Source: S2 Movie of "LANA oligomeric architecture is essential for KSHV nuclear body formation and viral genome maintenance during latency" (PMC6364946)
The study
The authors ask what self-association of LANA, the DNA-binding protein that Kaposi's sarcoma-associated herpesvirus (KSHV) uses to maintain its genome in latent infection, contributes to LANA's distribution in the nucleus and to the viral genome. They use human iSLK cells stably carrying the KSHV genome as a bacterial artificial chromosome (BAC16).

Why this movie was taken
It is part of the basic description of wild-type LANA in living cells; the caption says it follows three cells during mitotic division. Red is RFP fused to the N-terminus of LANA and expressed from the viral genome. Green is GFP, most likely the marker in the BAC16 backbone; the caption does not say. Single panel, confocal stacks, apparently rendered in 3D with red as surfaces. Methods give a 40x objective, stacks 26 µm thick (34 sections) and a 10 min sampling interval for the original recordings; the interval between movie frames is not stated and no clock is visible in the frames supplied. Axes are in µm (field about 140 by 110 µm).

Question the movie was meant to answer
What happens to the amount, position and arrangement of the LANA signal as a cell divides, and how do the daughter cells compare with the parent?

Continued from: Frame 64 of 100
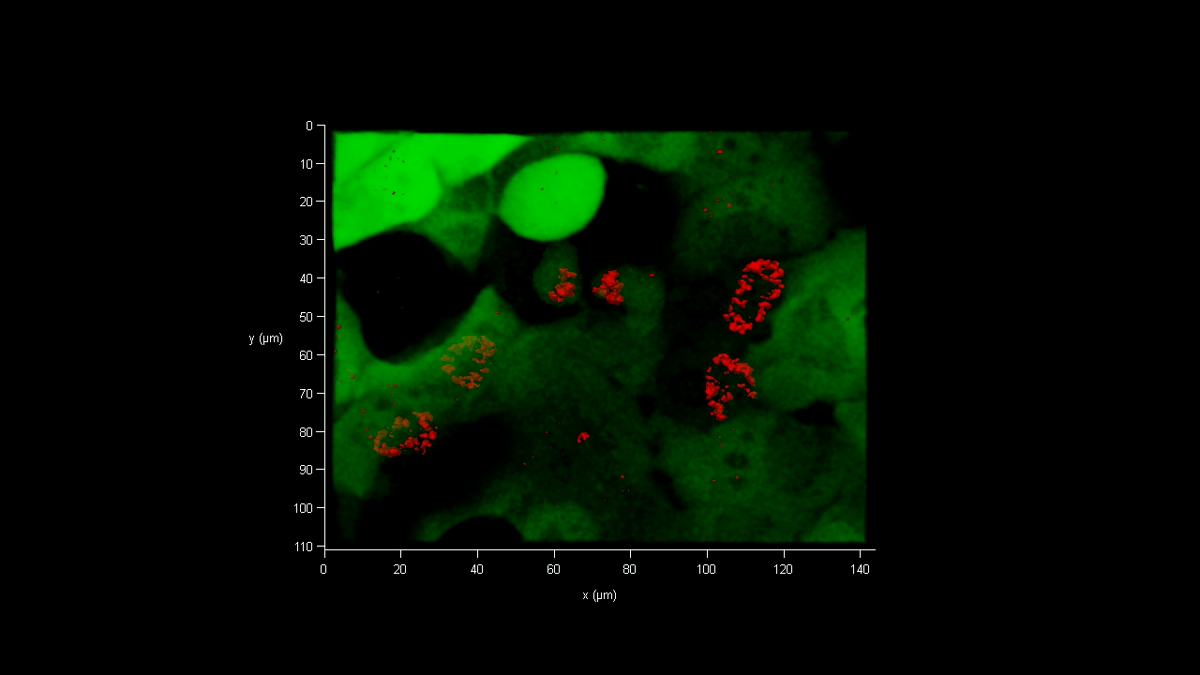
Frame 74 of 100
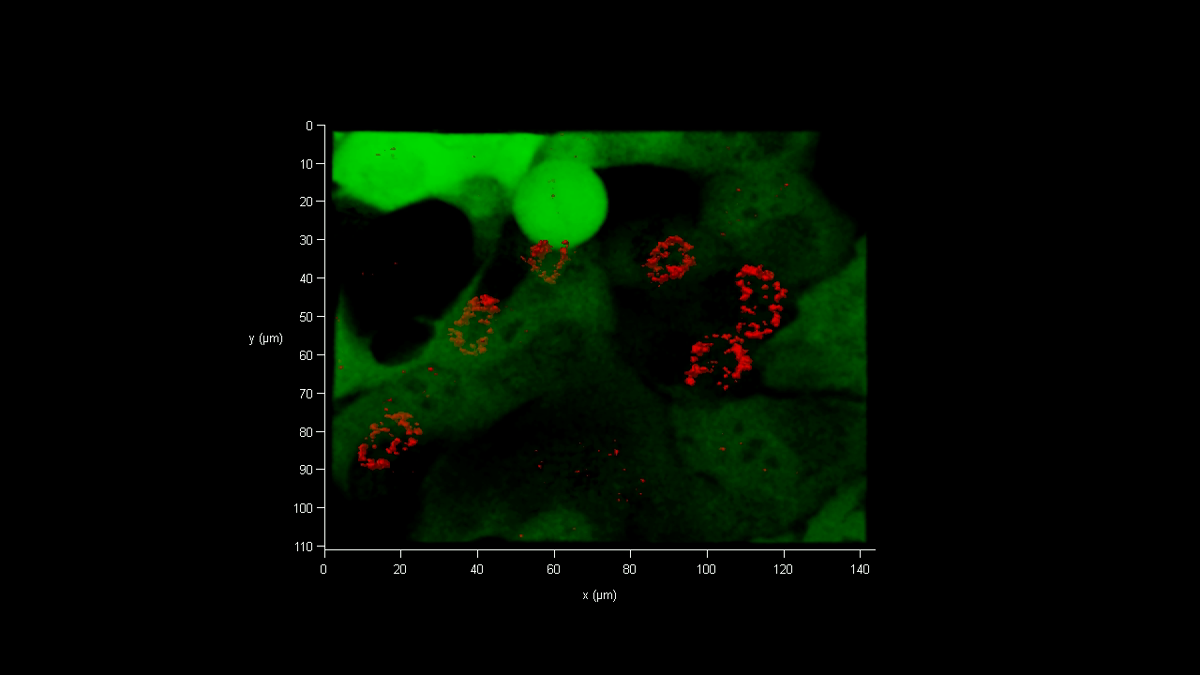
The central cell's daughters are rebuilding nuclei, so all three LANA-rich parents have now passed through the same sequence. Their LANA masses are still compact one recorded image after separation, then open over the next two into clustered rings some 12–14 µm across, smaller than the parent's ring of about 20 µm. This fits LANA staying on chromatin as it decondenses; the gaps return with the rings, whether or not nucleoli make them. The sisters move from about 12 to 32 µm apart, faster than in the earlier pairs, as the daughter cells probably respread and crawl away. The daughter that comes to lie against the rounded GFP-bright cell shows less LANA than its sister throughout, about two thirds to nearly nine tenths of the visible area. Part of its ring is veiled by another GFP-positive cell, so this is suggestive but unsafe evidence of unequal shares.

The older daughters keep their rings while one pair closes to about 19 µm and the other parts to nearly 40 µm, so nuclear position changes without disturbing LANA's arrangement.

The GFP-bright cell stays round without a furrow; mitosis, detachment or stress remain possible.

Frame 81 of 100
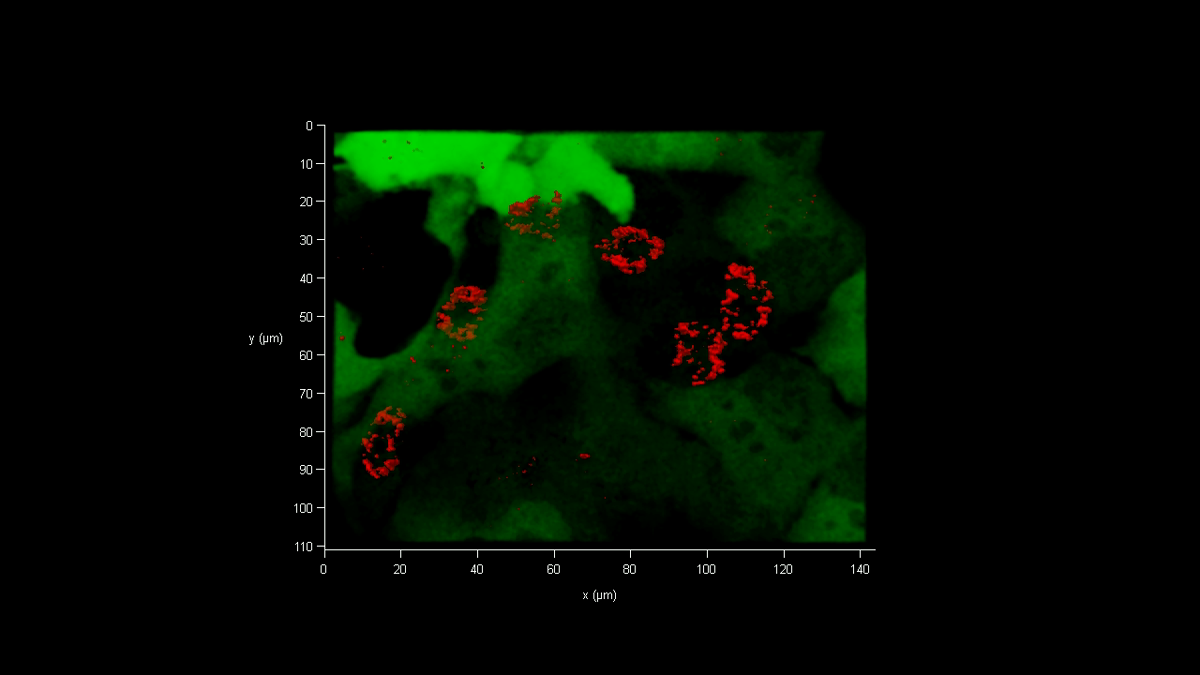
The GFP-bright, LANA-poor cell has been in mitosis, and it now divides. It stays a single sphere about 25 µm wide for most of the interval, splits between two consecutive recorded images into two rounded bodies with a cleft between them, and by the next image one daughter is already respreading into a blunt arm. This settles my earlier uncertainty against simple detachment or stress. It stayed round for about ten recorded steps before splitting, against five or six from rounding to separation in the LANA-rich cells, perhaps from delayed chromosome alignment. Its few dots cannot show whether LANA was shared.

The central cell's daughters keep their clustered rings. One lengthens from about 13 to 17 µm, fitting nuclear growth after mitosis. The other shifts about 12 µm toward the dividing neighbour, mostly as that cell splits, probably moving into freed space; it retains many clusters but still shows only about half its sister's visible LANA. The older daughters keep their arrangement, with no sign that LANA disperses or fuses after division.

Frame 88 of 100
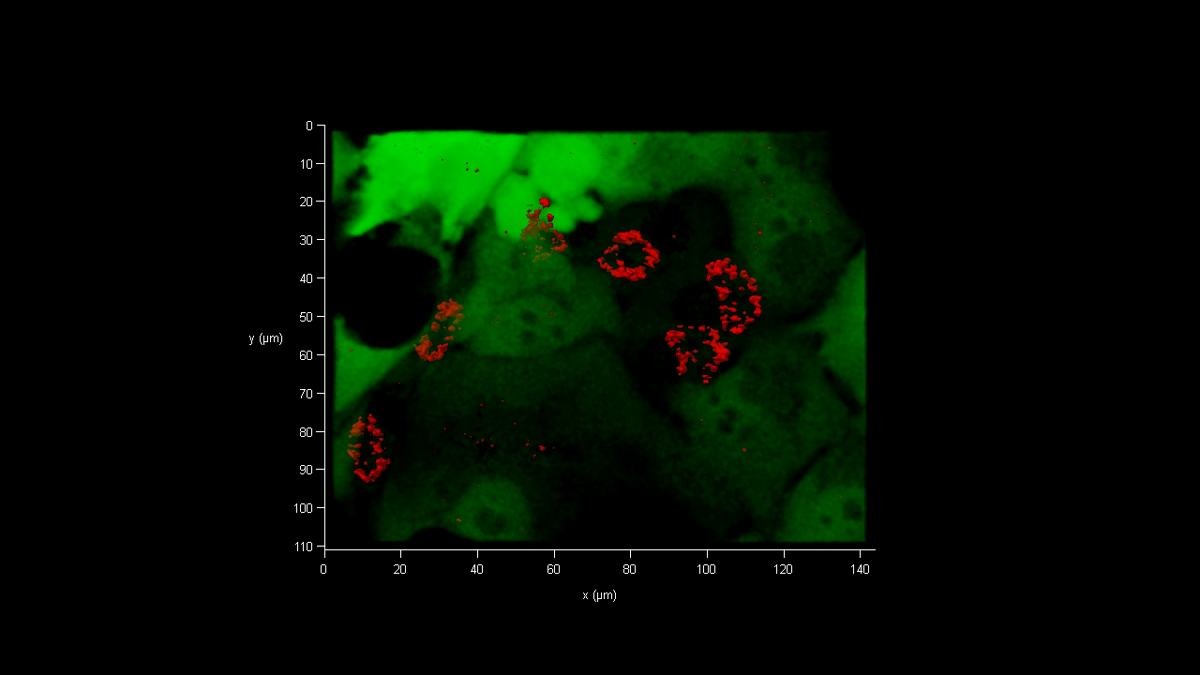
No LANA-rich cell divides again; the six daughters are in interphase and keep their LANA clusters while neighbouring cells reshape some of the nuclei. The first pair's upper daughter changes steadily. Its LANA ring narrows from about 12 to 8 µm, lengthens to about 17 µm and shifts several micrometres along the edge of the GFP-negative area, beside a large GFP-positive cell. Squeezing by that cell is likely, though nuclear tilt could look the same. The central cell's partly covered daughter drifts sideways, then in the last two frames its ring collapses into a narrow, uneven band against the GFP-bright cells. A turned or indented nucleus is likelier than renewed mitosis, since the clusters stay separate and form no clean plate.

The GFP-bright daughters respread unevenly: one sends out pointed processes, while the other withdraws its blunt arm into rounded lobes. The remaining LANA-rich daughters barely change, so the clustered arrangement persists well after division, and deformation of a nucleus does not disperse it.

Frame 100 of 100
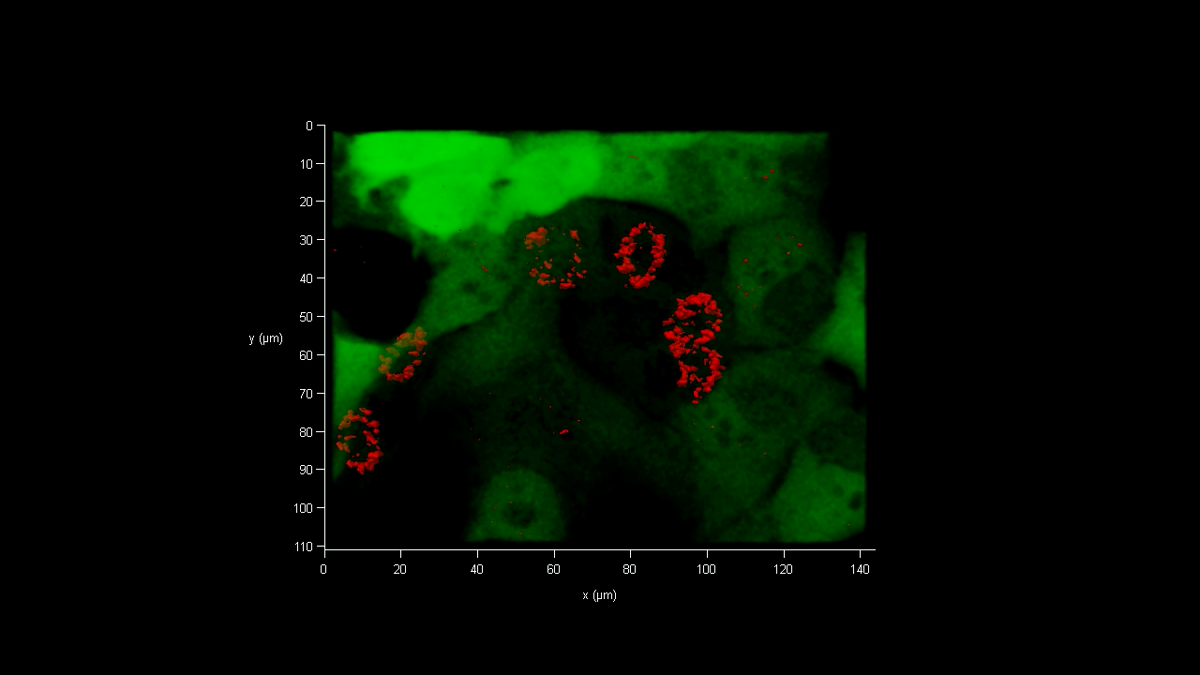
The six LANA-rich daughters end the movie in interphase, still carrying parent-like clustered rings while crowding moves and reshapes their nuclei. The central cell's partly covered daughter confirms that its collapse was nuclear tilt or indentation, not mitosis: as it shifts clear of the GFP-bright cells, its narrow band steadily reopens into a ring about 16 µm across. Its clusters remain sparser than its sister's, with about 60% of the visible area. The authors' view from the opposite side also shows it sparser, so GFP veiling alone is unlikely; less LANA, or clusters thinned below the threshold in a flatter nucleus, could explain it, and equal inheritance is not proven. The sister's ring turns its long axis by roughly 50–60° without scattering, fitting nuclear rotation or reshaping.

The second pair's nuclei close to about 13 µm, and their rings abut yet stay distinct, as expected if separate envelopes confine LANA. The first pair's narrowed daughter moves about 11 µm, closing on its sister, and its ring widens slightly again.

Across three divisions, LANA compacts, separates into two masses and rebuilds clusters, probably because it stays bound to chromatin. Episome number remains unmeasured.

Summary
Human iSLK cells carry KSHV episomes that lack centromeres. In other work, LANA tethers these to host chromosomes [PMC4982378], and this movie fits that. Three LANA-rich cells each hold ring-like clusters in interphase (frames 1–16) that travel and turn with their nuclei. They divide in succession, separating LANA by frames 28, 46 and 64. Forty of the 100 frames repeat the one before, leaving 60 recorded images; if these are 10 min apart, the three separations span about 3.7 hours and the movie about 10. Each time LANA gathers into a compact bar, probably on metaphase chromosomes, and parts into two masses. Within two or three recorded images of separation these open into clustered rings in smaller nuclei, presumably as chromatin decondenses. A GFP-bright, LANA-poor neighbour rounds up by frame 64 and divides near frame 80. By frame 100 six LANA-rich daughters keep their clusters, even where crowding has reshaped or partly hidden their nuclei. Chromatin attachment remains an inference, since neither DNA nor episomes are labelled.

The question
The movie answers partly. Position and arrangement are clear: LANA stays concentrated with what are probably chromosomes, compacts, splits in two across the bar and rebuilds parent-like clustered rings. The three sequences are frames 17–38, 36–53 and 54–74; frames 22–26, 39–43 and 59–61 show the bar-like plates, and frames 74 and 100 show all six daughters. The authors' rotated view of the central cell shows its plate as an upright ring of LANA about 14 µm across. No lasting dispersal of LANA through the cell is seen, although diffuse signal below the surface threshold would be missed. Amount is not settled. Sisters of the first two divisions have nearly equal visible areas when they part. In the third, one shows about three quarters of the other's and about 60% by the end, and looks sparser from the opposite side too. Thresholding, nuclear tilt and GFP veiling still prevent a true comparison with the parent. Individual clusters cannot be traced through mitosis, and KSHV genome clusters are reported to partition randomly [PMC8402831], so equal episome sharing is unproven.

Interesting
1. LANA-rich cells are GFP-dim, while the GFP-brightest cell has few LANA dots, and daughters largely keep these differences. Episome number, promoter silencing or clonal history could cause this. The contrast is clear in this field, but few cells are sampled and thresholding may exaggerate it. Sorting by GFP, then measuring LANA and viral DNA by FISH in single cells, would test it.

2. Central gaps return after every division, and the rotated metaphase plate is hollow too. Nucleoli could leave interphase gaps, but GFP inside these is mostly not darker than around the nucleus, whereas nucleoli elsewhere in the field are small GFP-dark spots. LANA clusters preferring peripheral chromatin could explain them, with chromosomes arranged around the spindle axis explaining the hollow plate. The recurrence is clear, the cause unsure. Live DNA, nucleolar and lamin markers would separate these explanations.

3. The GFP-bright cell stays round for about ten recorded steps before splitting, against five or six from rounding to separation in the LANA-rich cells. Delayed chromosome alignment, ploidy or phototoxicity might explain it. Confidence is low: it is one cell. Timing mitosis in many cells with labelled histone, across LANA and GFP levels and light doses, would test this.

